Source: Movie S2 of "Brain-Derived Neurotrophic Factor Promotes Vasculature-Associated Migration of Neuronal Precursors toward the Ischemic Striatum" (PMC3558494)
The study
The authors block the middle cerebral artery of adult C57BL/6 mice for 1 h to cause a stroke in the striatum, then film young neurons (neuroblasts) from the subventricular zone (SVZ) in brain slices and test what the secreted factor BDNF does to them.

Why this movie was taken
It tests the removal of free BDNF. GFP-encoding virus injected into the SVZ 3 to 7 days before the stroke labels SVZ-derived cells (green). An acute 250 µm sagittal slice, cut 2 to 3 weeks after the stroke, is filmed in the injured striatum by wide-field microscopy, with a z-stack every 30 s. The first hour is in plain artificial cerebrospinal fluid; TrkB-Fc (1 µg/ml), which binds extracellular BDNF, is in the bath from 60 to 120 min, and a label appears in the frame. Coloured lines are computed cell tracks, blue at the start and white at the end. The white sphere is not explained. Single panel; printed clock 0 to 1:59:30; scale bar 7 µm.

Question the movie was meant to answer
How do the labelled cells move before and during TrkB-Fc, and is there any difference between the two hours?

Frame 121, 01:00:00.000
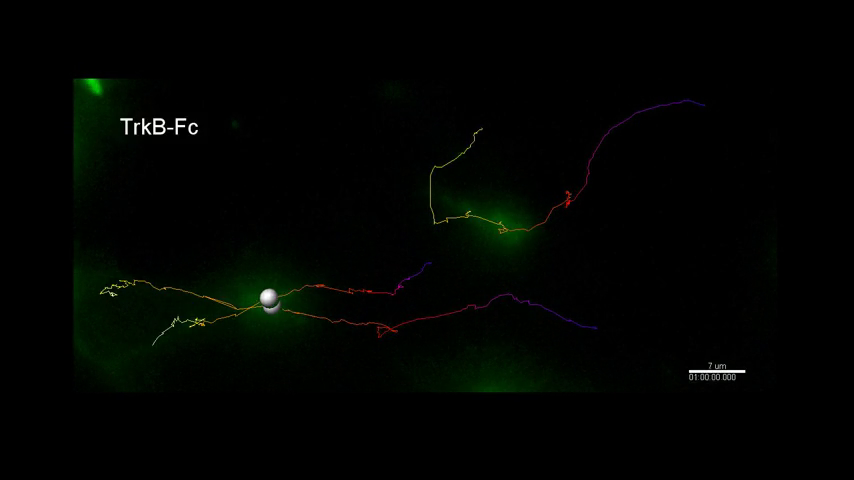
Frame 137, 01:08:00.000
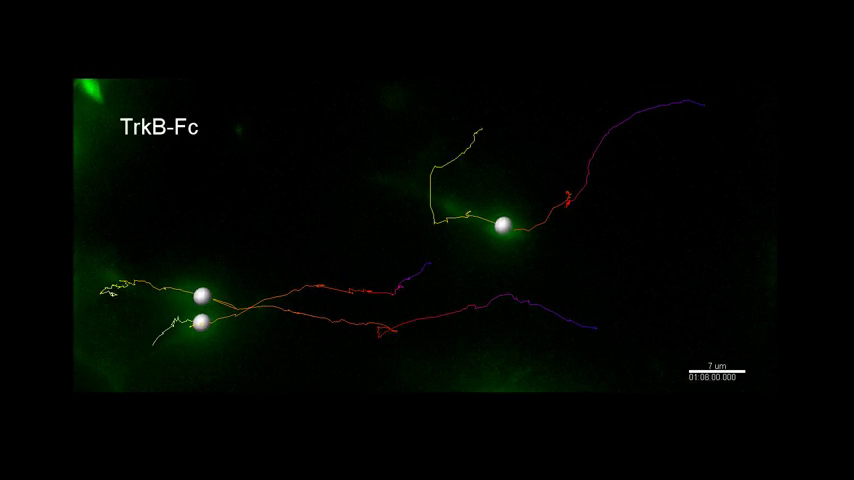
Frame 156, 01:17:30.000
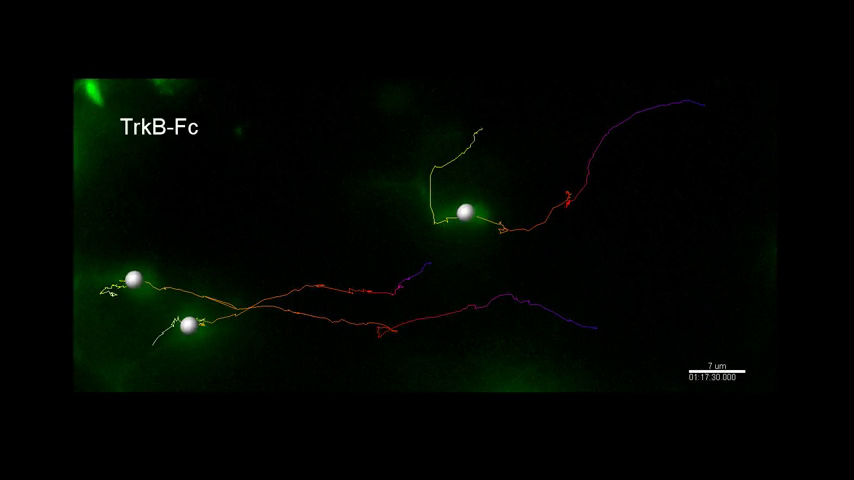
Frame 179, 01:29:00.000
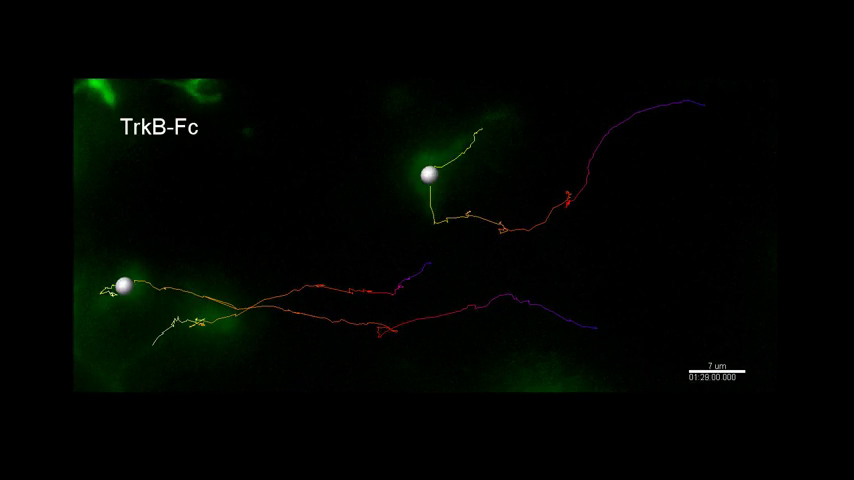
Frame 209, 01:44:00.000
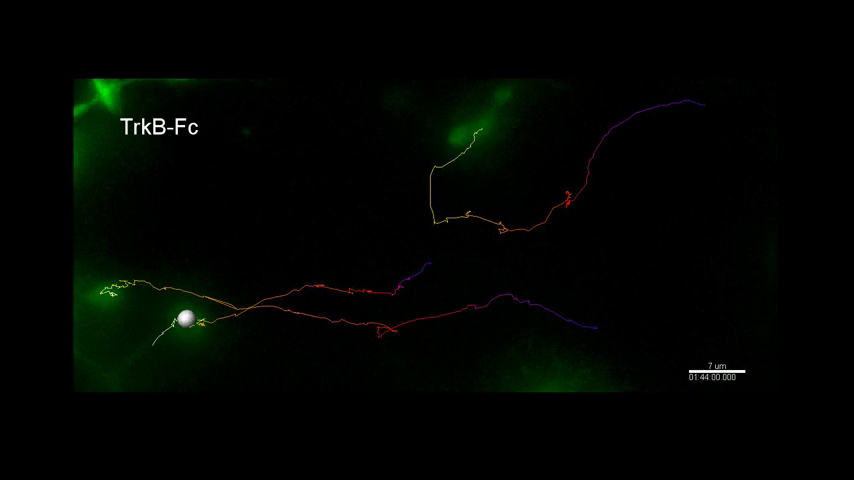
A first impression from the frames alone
The upper cell keeps its speed in TrkB-Fc but loses directional persistence, ending in a near U-turn. The notes compare path lengths, but the track shapes differ more than the distances. By rough reading of the track, the upper cell gains about 29 µm net over about 35 µm of path in the first hour (straightness about 0.8), but only about 13 µm net over about 30 µm in the second (about 0.4). It turns twice and finally heads partly back. In the baseline hour all three cells share one general heading; only this cell abandons it, and only after TrkB-Fc. Inference: BDNF, perhaps held along vessels or astrocytes, could stabilise heading rather than drive each step, so total distance would miss its effect. A curved unlabelled scaffold would give the same path. This is one cell, with a first bend already present in baseline.

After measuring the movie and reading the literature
A migrating young neuron forks and turns back
One of three tracked young neurons in stroke-injured mouse brain turned partly back after a BDNF-blocking protein was added, by forking and following one branch, but it had forked and bent in the same way before the protein, so the movie does not show that losing BDNF made it turn.

What cannot be tested comes first. There is one TrkB-Fc movie, no IgG-Fc movie, and no vessel or astrocyte label here, so the cause of the turn is open. What can be said concerns three tracked cells, one of which turns back.

That turn is real. Before the drug the upper cell covers 36.9 µm of path for 29.4 µm net (straightness 0.80); afterwards 28.4 µm of path gives 12.9 µm net (0.45). Sampling interval and drift correction do not remove the difference, nor does matching duration: 41-minute windows before the drug score 0.73 to 0.81, against 0.48 after it. Its pace is about the same. The track ends at frame 203; later the cell body mostly rests.

The fluorescence shows how it turns. With the cell body paused, the leading process carries a left branch and an upward branch from about frames 132-140. The left one fades, and at frames 176-180 the body jumps into the upward one. This is a corner rather than a continuing wander: the last half-hour window scores 0.93.

The same cell did something similar before any TrkB-Fc. At frames 8-26 a left side branch appears and is lost by frame 32, and the body follows the remaining branch round a downward bend. So forking, losing a branch and bending do not need the drug in this cell. In untreated Movie S1, one of one tracked cell reverses by 180 degrees along a vessel, growing a process from its opposite pole; it shows no visible fork, so it speaks for drug-free reversal only.

Several measurements lean the other way. The later fork begins 6-8 minutes after the drug label, the later turn is larger, and straightness falls somewhat in all three tracks. For one lower cell this largely reflects stalling, both keep their heading, and their identities are uncertain at a crossing. A drug effect is therefore not excluded, only unsupported.

The source paper describes random headings, exploring processes and cell bodies following a stabilised process in this tissue. Fig. 7A appears to show this cell, mirrored, with the turn unremarked. I found no directionality measure by treatment.

The general idea is in print: TrkB-Fc reduces directed migration in the rostral migratory stream with a small loss of speed, and TrkA-Fc does not (PMC4324876). Only its extension to injured striatum would be new, and one cell cannot carry it. I judge this ordinary exploratory turning (about 0.85) and of low interest.

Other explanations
1. TrkB-Fc destabilises heading (about 0.1). For: timing, lower straightness at matched duration, straightness lower in all 3 tracks, and TrkB-Fc lowers directed migration in the rostral migratory stream. Against: 2 of 3 cells keep heading; one of these falls largely because it stalls (net 1.4 µm in the last half hour); the same cell forked and bent before the drug; 1 untreated cell reverses.
2. Curved vessel or astrocyte scaffold (about 0.5, compatible with the best explanation). For: soma and process follow one smooth curve; recruited cells follow vessels and jump between them. Against: nothing is labelled here, so untested.
3. Tracking or drift artefact (below 0.03). Against: GFP soma and process make the turn; drift correction changes little. 
4. Straightness index: stalled paths score low. It contributes for the lower cells but not for the upper cell's corner.

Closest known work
Nearest: PMC4324876 (opened). Same: TrkB-Fc on SVZ-derived neuroblasts in slices; far fewer cells migrate in a directed way (meandering index), speed falls slightly (61.2 to 51.6 µm/h), TrkA-Fc has no effect. Differs: postnatal RMS, population data. It cites Snapyan 2009 for impaired adult directionality and Bagley and Belluscio 2010 for no disruption (neither opened). Left as new: only the post-stroke striatum setting, untested with 1 cell. PMC9814466 (opened in passages): proposes a BDNF gradient steering neuroblasts after cortical trauma; no turn tracking in the passages read. PMC7642122 (opening of abstract only): branching and nucleokinesis in guided interneuron migration. Source PMC3558494 (opened): exploration and random headings in the same tissue.

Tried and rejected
Drift and splicing: small drift, no repeated frames at the threshold used. Focus and bleaching were not quantified. Automatic linking swapped the lower cells; redone by position, still ambiguous. First scale script failed, replaced. Hourly straightness rejected as a readout of reversal: S1 gives 0.75 and 0.72 although the cell reverses between the hours. Sliding windows did not weaken the observation for the upper cell. Forking in the two lower cells could not be judged through the haze.

